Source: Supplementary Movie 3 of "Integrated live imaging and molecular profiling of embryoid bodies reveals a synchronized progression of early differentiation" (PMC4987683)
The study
The authors grow embryoid bodies (EBs), balls of about 500 mouse embryonic stem cells at the start, from E14 cells carrying a Brachyury-GFP reporter. They film them in microwells by 3D two-photon microscopy while they differentiate without added directing signals, measure gene expression in single EBs at harvest, and test what changing Wnt or BMP signalling does.

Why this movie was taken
It is part of the signalling perturbation tests. CHIR 99021 inhibits Gsk3β and so activates canonical Wnt signalling. Green is GFP reporting expression of Brachyury, a mesendoderm marker; cells without GFP are not visible. Top panel: untreated control. Bottom panel: CHIR, labelled 24h–74h, so treatment began before filming. Each panel is a 3D rendering; the green box and numbers are drawn axes, not sample, and the viewing angles can differ. The printed clock runs from 38 to 87 hours after the switch to differentiation medium, over 17 frames (about 3 h apart if evenly spaced). Scale bar 100 µm.

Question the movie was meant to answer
Does CHIR treatment change when, where and how Brachyury-GFP appears in EBs over time?

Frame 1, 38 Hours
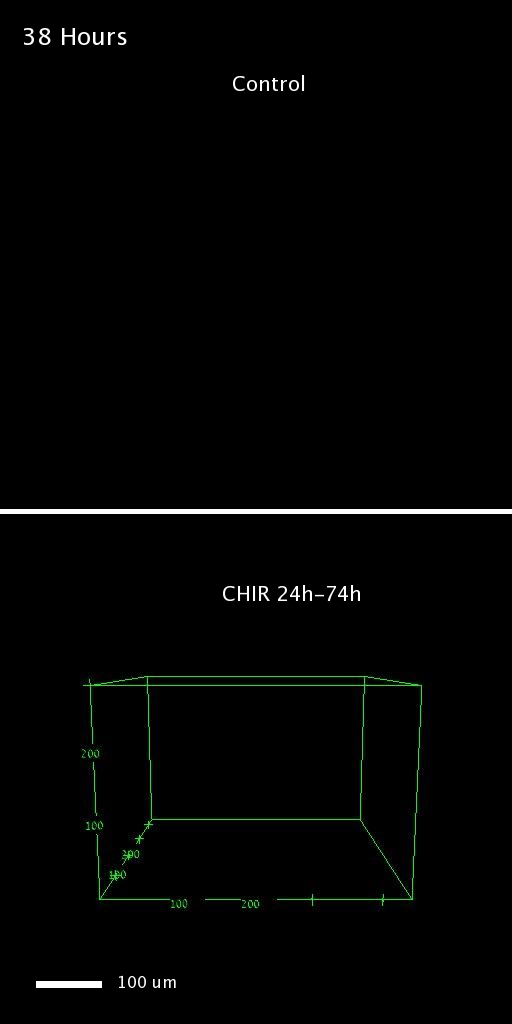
Each embryoid body is a ball of mouse embryonic stem cells, about 500 at the start, leaving pluripotency without added directing signals. In the mouse embryo, Wnt, Nodal and BMP signalling together switch on Brachyury, a T-box transcription factor, in posterior epiblast cells as they enter the primitive streak and become mesendoderm. In embryoid bodies the cells must supply these signals to one another, so expression can begin locally and spread, or stay patchy. CHIR bypasses the Wnt ligand step: with Gsk3β inhibited, β-catenin escapes degradation, enters nuclei and works with TCF/LEF factors at targets that include Brachyury itself. Because the drug reaches cells from the medium, the test is whether it makes onset earlier, broader or less localised than in the control.

At 38 hours the treated cells show no Brachyury-GFP, although the label implies about 14 hours in CHIR. If that silence is real, Wnt activation alone does not immediately induce the gene. This fits work in flat cultures, where mouse embryonic stem cells become competent to make mesendoderm only after about two days of undirected differentiation (PMC4154298). The control has no rendered volume yet, so it says nothing here, and the treated volume is wholly empty, so missing data cannot be excluded. GFP maturation and the detection threshold could also hide weak, recent transcription, and unlabelled cells are invisible, so body size and shape are unknown.

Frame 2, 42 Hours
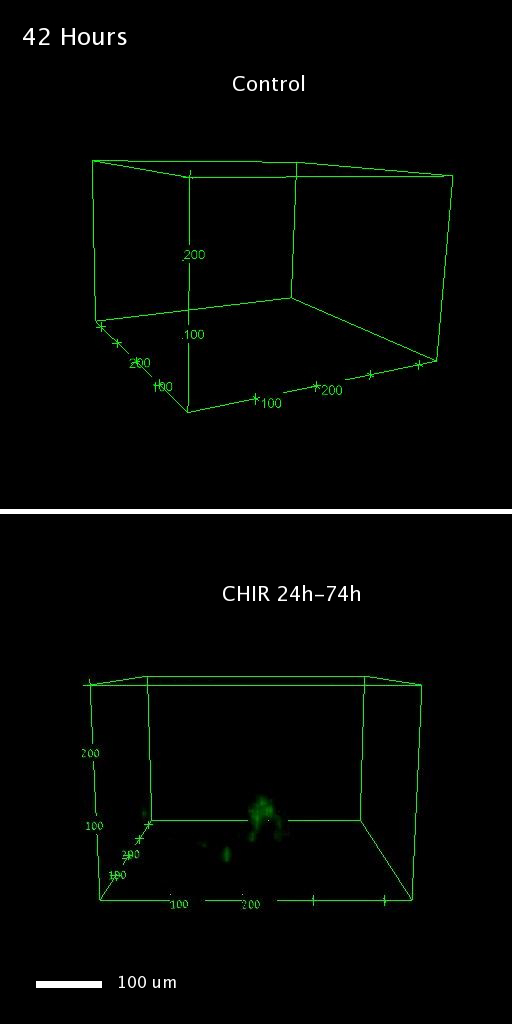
Cells in the CHIR-treated embryoid body are expressing Brachyury by 42 hours, about 18 hours into the drug by the label, while the control, now rendered for the first time, shows none. The first expression is faint and local: one cluster roughly 50 µm across, large enough to hold tens of cells if filled, plus a separate spot about the size of one or two cells and a fainter one farther off. CHIR should stabilise β-catenin in every cell it reaches, so this patchy start suggests that cells differ in readiness to respond. In flat cultures too, CHIR alone turns on a Brachyury reporter in only about a quarter of cells at its peak, and unevenly (PMC4171571). Some cells here have probably left the naive state sooner, or sit where endogenous Nodal or BMP signalling is stronger. Uneven drug penetration is another possibility, and weaker expressers may still fall below detection.

The separate spots hint at independent activation in more than one place, or could be autofluorescent debris. Cluster and spots all appear together after an empty volume, so 42 hours is the latest possible onset rather than a timed one. Earlier expression fits Wnt activity limiting the untreated cells, but this is one embryoid body per condition.

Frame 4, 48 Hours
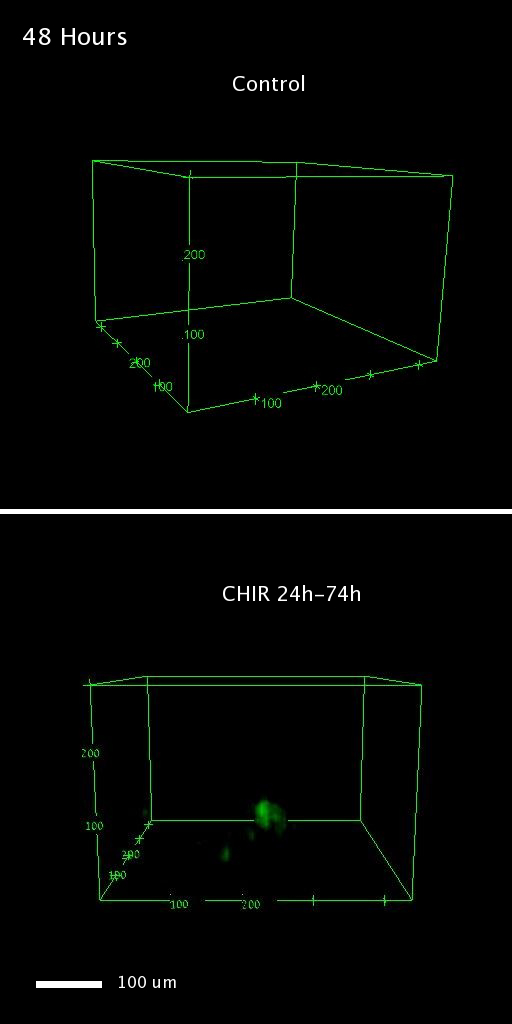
The CHIR-treated embryoid body is strengthening Brachyury expression within its first cluster rather than switching the gene on throughout. Over six hours the cluster stays about 50 µm across, fills out and then becomes more compact, with its brightest GFP now in one part, perhaps a few cells. Cells already responding are probably accumulating reporter as β-catenin-driven transcription continues. Neighbours show no wave of activation, so about 24 hours of drug, by the label, still has not made most cells express detectable Brachyury. That supports unequal readiness, though uneven drug access remains possible. The changing outline could reflect cells rearranging or the embryoid body turning, and this spacing cannot separate them.

The separate spot neither brightens nor grows, which weakens my earlier suggestion of independent activation there: it could be a weak expresser, or an autofluorescent dying cell. The control remains silent, so the treated embryoid body's lead is now at least six hours.

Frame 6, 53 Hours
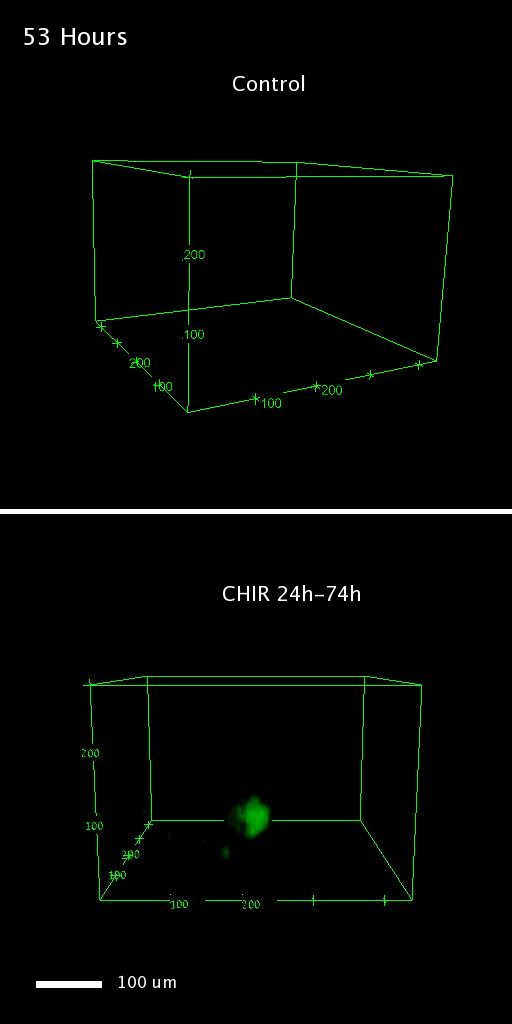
Most cells in the CHIR-treated embryoid body's cluster now express Brachyury strongly. At 48 hours only one part was bright. Five hours later strong GFP fills most of the cluster, which has grown modestly to about 60 µm with a dim fringe on one side. Weak expressers are probably catching up as reporter accumulates, while the fringe may be newly responding neighbours. Mouse embryonic stem cells typically divide about every 12 hours, so proliferation could explain some of the growth but not the brightening.

Expression stays next to the founding group even though the drug should act widely. In the embryo, Brachyury, Wnt, Nodal and FGF reinforce one another, and a similar local relay could operate here; shared readiness of adjacent cells would look the same. The separate spot fades, further weakening the case for a second growing site. The control is still silent, so the treated embryoid body now leads by at least eleven hours.

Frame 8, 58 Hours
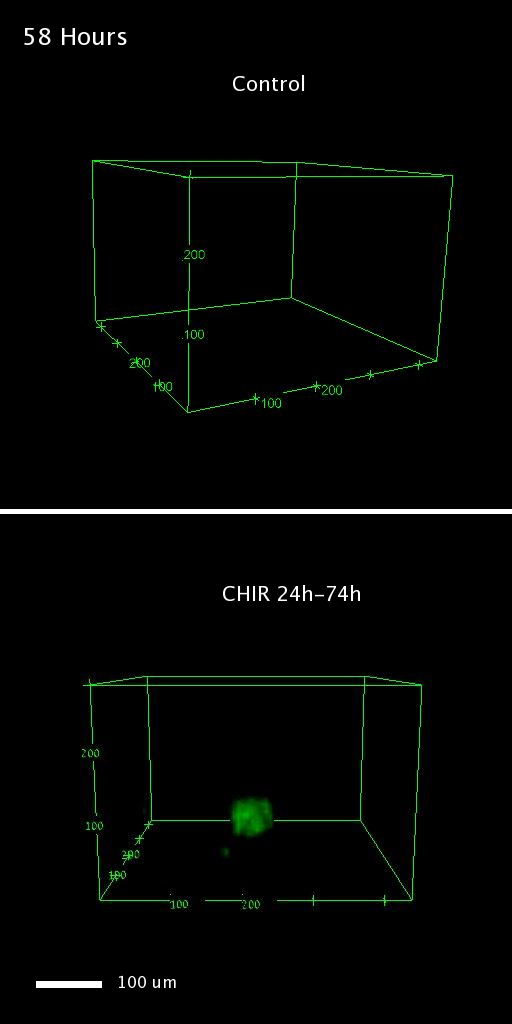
Brachyury expression in the CHIR-treated embryoid body evens out across the cluster rather than spreading steadily beyond it. At 53 hours strong cells sat beside a dim fringe. By 56 hours the fringe has become a distinct lobe beside a dark gap, stretching the cluster to about 75 µm; by 58 hours the gap has closed and moderate, fairly uniform GFP fills a compact group a little over 60 µm wide. The lobe's cells probably accumulated reporter and then were drawn in among the strong expressers, or turned behind them. The former bright part is somewhat dimmer, but standard GFP is stable for many hours, so Brachyury shutdown is an unlikely sole cause. Cell rearrangement, turning of the embryoid body or altered imaging depth could all contribute. The straight edges may be rendering or cropping, so the outline is weak evidence for compaction.

The separate spot persists, faint and nearly still while the cluster shifts relative to it. It could be debris or a dying cell outside the embryoid body, although a weak expresser remains possible. The control is still silent, extending the treated embryoid body's lead to at least sixteen hours, in line with Wnt activity limiting onset.

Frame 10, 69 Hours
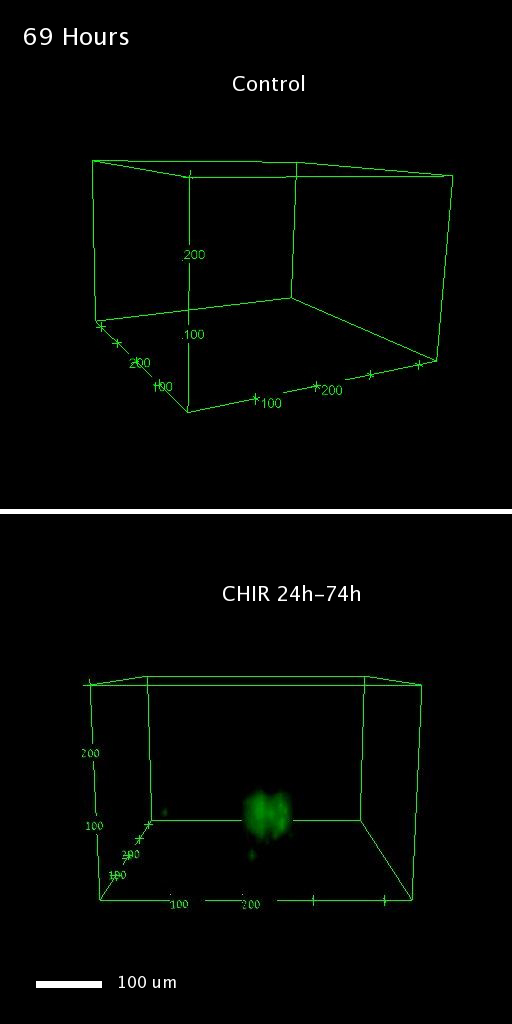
The Brachyury-expressing population in the CHIR-treated embryoid body is expanding while staying a single group. It becomes rounder by 61 hours, then reaches about 75 µm across by 69 hours, from a little over 60 µm. Its projected area grows by about a third; if roughly spherical, that is about a 1.5-fold gain in volume over 11 hours. Less than one division of the cells already expressing Brachyury could account for it, so recruitment of neighbours is possible but not required. Mean GFP does not rise, perhaps because synthesis now roughly balances dilution by division. Dimmer gaps inside the group may hold weak or negative cells.

The group, the nearby spot and a fainter distant spot all shift the same way between 61 and 69 hours, which suggests well or stage drift more than migration. The nearby spot stayed put earlier while the group moved, so it is probably not part of the group. Silent cells are invisible, but 500 founder cells alone would pack into a ball of roughly 100 µm, so unless many were lost this group is probably only part of the body.

The control remains silent, at least 27 hours behind.

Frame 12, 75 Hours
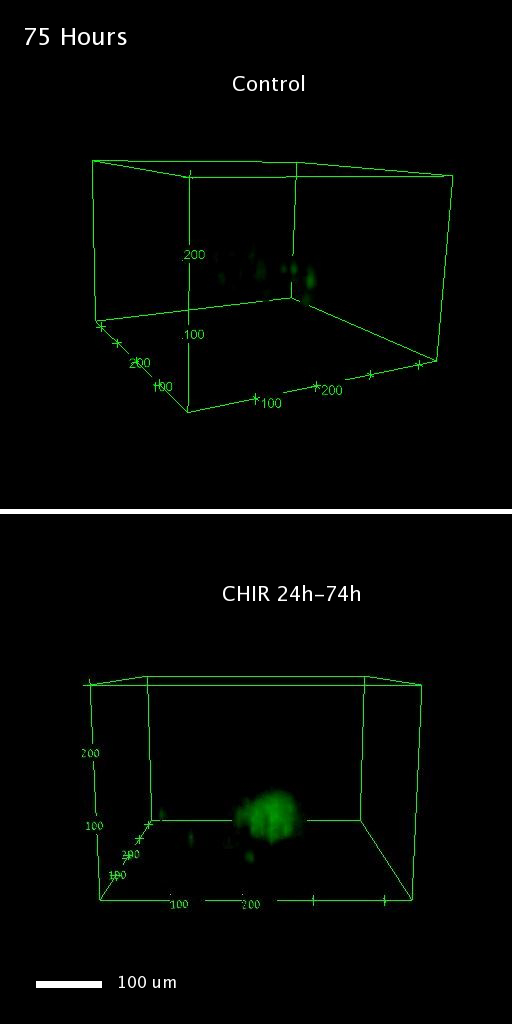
Control cells have begun to express Brachyury without added Wnt activation. Faint GFP first appears at 72 hours and persists at 75 without getting stronger, in several separate spots about the size of one or a few cells, spread over roughly 150 µm. This onset is about 30 hours after expression was seen in the treated embryoid body. Other untreated bodies in this study first show signal at about 68 to 81 hours, so this control is typical and the lead exceeds their natural spread. CHIR therefore probably advances a step that untreated cells reach through their own signals. The scatter suggests that competent cells respond at several sites, perhaps where local Wnt and Nodal cross a threshold. Early expressers moving apart before detection is another possibility.

In the treated embryoid body, GFP summed over the view rises by about 30% between 72 and 75 hours as a dimmer lobe joins one side of the main group, bringing its extent to about 100 µm, while a new weak spot strengthens farther away. The lobe is probably newly responding neighbours, though cells moving outward or turning of the body could also produce it. CHIR treatment has just ended by the label, and stable GFP would hide any immediate loss of transcription.

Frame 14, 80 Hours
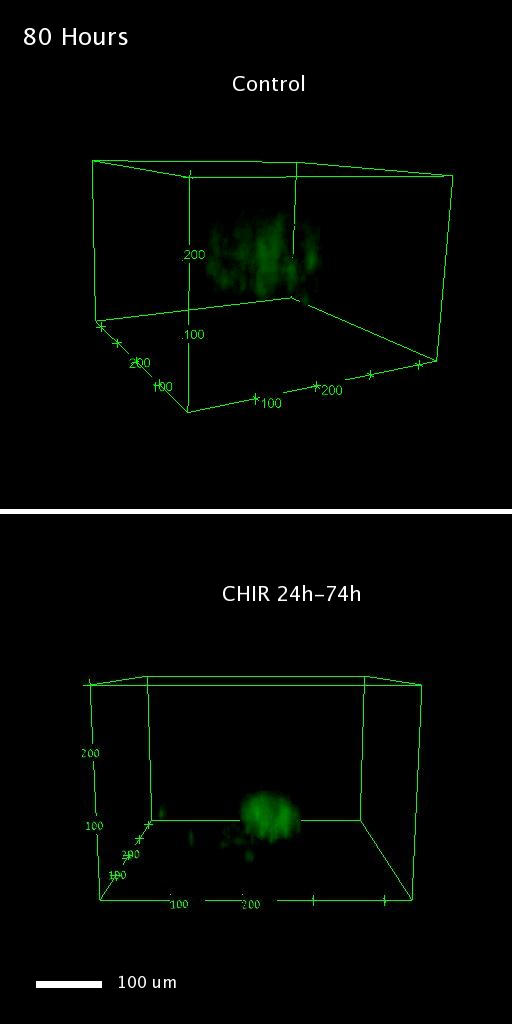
Control cells are switching on Brachyury across a broad region within about five hours. The scattered spots at 75 hours first gain brighter neighbours, then merge into a dim, uneven domain roughly 170 µm wide and 140 µm tall, with about a tenfold gain in GFP signal. Division is too slow to explain this, so many previously silent cells have probably crossed the detection threshold together. Across its width the domain fills in at many places at once, but its lower limit stays put while its upper limit climbs. Other untreated bodies in this study also fill from below, so expression may start nearer one face and advance, although weak signal deep in the body would be detected last and look the same. Widespread competence with shared Wnt and Nodal signals still fits better than spread from one founder group. The vertical streaks probably reflect poor depth resolution rather than elongated cells.

The treated population stays compact, about 90 µm across. Its side lobe is no longer distinct, which weakens my reading of it as newly recruited neighbours; turning or rearrangement fits better. Its GFP has stopped rising and is already about a tenth below its 75-hour level, while a few dim cells or fragments show beside the group. CHIR advanced onset here without producing a larger domain, perhaps because the treated body is smaller or fewer of its cells responded.

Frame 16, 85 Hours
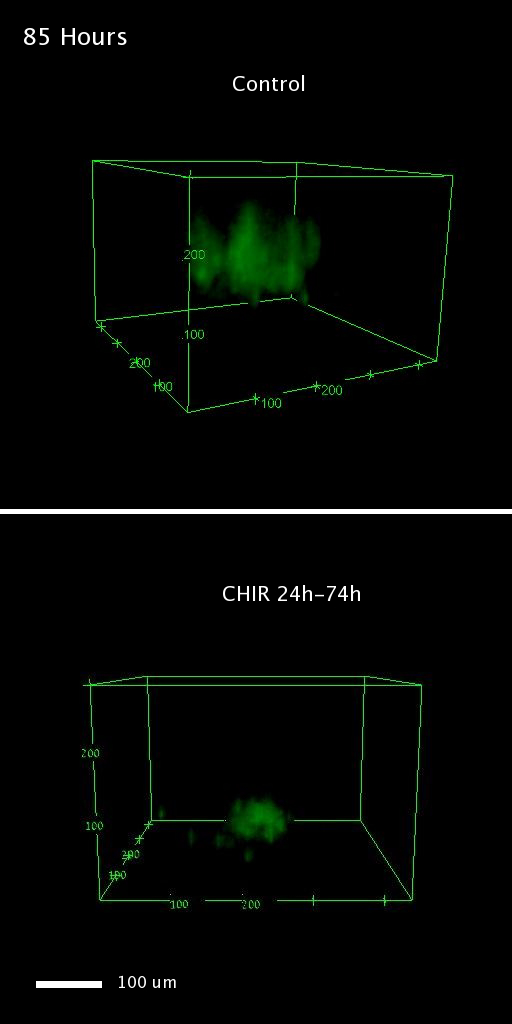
Brachyury-GFP is still rising in the control embryoid body while the treated body's decline becomes plain. Control cells fill in the domain, whose signal grows about 2.5-fold as it widens from about 170 to 195 µm, with patches merging around a strong centre. Early expressers are probably accumulating GFP as neighbours cross threshold; a dim gap near one edge shows that activation remains uneven.

The treated group keeps nearly its width, at 80 to 90 µm, but becomes flatter, dims stepwise and turns mottled, losing almost a quarter of its GFP signal in five hours, as if some cells fade faster than others. Division should spread stable GFP over more cells and more volume, and this group does not expand, so dilution alone is a poor explanation. Reporter turnover, death or departure of bright cells, turning of the body, or bleaching could contribute. CHIR has been gone about 11 hours by the label, and withdrawal could have lowered transcription. It need not have: some untreated bodies in this study also begin losing GFP some 12 to 15 hours after their onset, and Brachyury is transient in differentiating cells generally (PMC4171571). Nearby faint spots do not dim similarly, arguing against a general loss of detection.

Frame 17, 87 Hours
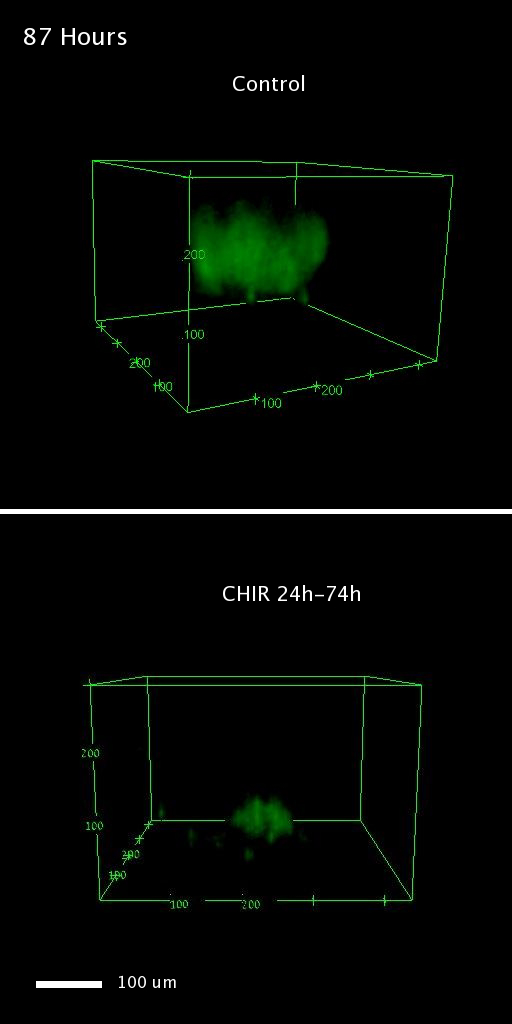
The control's visible domain becomes nearly continuous, so its late, self-driven Brachyury expression now spans a broad block of tissue; with silent cells invisible, the fraction of the body responding is unknown. In about two hours the dark gaps between patches fill and GFP evens out and strengthens by nearly half, while width rises only slightly, from about 195 to 205 µm. This is infilling more than outward spread: lagging cells are probably accumulating reporter under shared Wnt and Nodal signals, although rearrangement could also close gaps. Only about 15 hours separate the first faint spots from this near-continuous domain, and GFP is still rising.

The treated group remains about 90 µm across and mottled, and it keeps dimming, by roughly another tenth in two hours. The decline is therefore continuing at about its earlier pace, with withdrawal and normal maturation both unresolved. Most nearby spots hold steady, although the dim patch closest to the group fades and breaks up, as if weak cells there were lost or moved.

In this pair, CHIR advanced onset by about 30 hours but did not produce the control's broad expression. Early Wnt activation may bring forward a ready subset, but one body each cannot establish that.

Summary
Embryonic stem cells leaving pluripotency express Brachyury once they are competent and receive enough Wnt, Nodal and related signals. CHIR supplies the Wnt step by stabilising β-catenin. Treated cells showed Brachyury-GFP by 42 hours, about 18 hours into the drug by its label; the empty treated volume at 38 hours suggests, but does not prove, that they were silent before. In flat cultures, competence to make mesendoderm takes about two days to emerge (PMC4154298), so CHIR probably met the first ready cells. Expression stayed in one group, which strengthened by 53 hours and widened from about 50 to 75 µm by 69 and 90 µm by 80. Proliferation could explain much of that growth.

Control cells, relying on their own signals, first showed scattered expression at 72 hours. Expression merged across about 170 µm by 80 hours, too quickly for division alone, and formed a nearly continuous domain about 205 µm wide, still brightening, by 87. Meanwhile treated GFP peaked near 75 hours, then fell and became mottled, losing more than a third of its signal by 87. The fall follows the labelled end of CHIR at 74, but some untreated bodies in this study also lose GFP some 12 to 15 hours after onset, so withdrawal need not be the cause. Because silent cells are invisible, the fraction of cells responding is unknown in both bodies.

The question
The movie answers partly. For timing, the difference is clear in this pair: CHIR-treated cells express Brachyury by 42 hours and control cells only by 72, with 48 and 69 showing treated expression beside a silent control. Other untreated bodies in the study start at about 68 to 81 hours, so the lead exceeds their natural spread. The manner also differs: one group grows slowly under CHIR, whereas scattered control sites merge within hours (72 to 80), and only the treated reporter is falling, from 77 to 87. For place, the answer is weak, because invisible silent cells and differing views prevent mapping expression onto either body. One body per condition here, unknown body sizes and a movie ending while control expression is still rising leave the generality and full duration of the effect unresolved.

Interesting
First, CHIR-treated cells gave a compact Brachyury domain, by the scale bar less than half the control's width. Perspective makes both widths uncertain by tens of percent, but the treated domain is still the narrower. Early Wnt activation may recruit only a ready subset: in flat cultures CHIR alone turns on a Brachyury reporter in about a quarter of cells (PMC4171571), and CHIR during the first two days reduces later responders (PMC4154298). Alternatively, the treated body may be small. A ubiquitous nuclear marker, with CHIR started at different times, would give the responding fraction.

Second, control sites scattered over about 150 µm merged at many places at once, yet the domain also filled from below upward, as in other untreated bodies. Widespread competence with shared signals fits, with moderate confidence; an advance from one face, or poor detection of the deeper side, could add the direction. Imaging from two sides with a Wnt reporter, and mosaic bodies containing cells unable to secrete Wnt, would test for relay.

Third, weak, separate spots became more numerous around the treated group between 69 and 80 hours, near the time of control onset. They could be late responders to endogenous signals, but also shed cells or autofluorescent debris; an untreated well in the study holds a similar lasting spot, so confidence is low. Nuclear tracking with a death dye, and blocking Wnt secretion from 60 hours, would separate these.

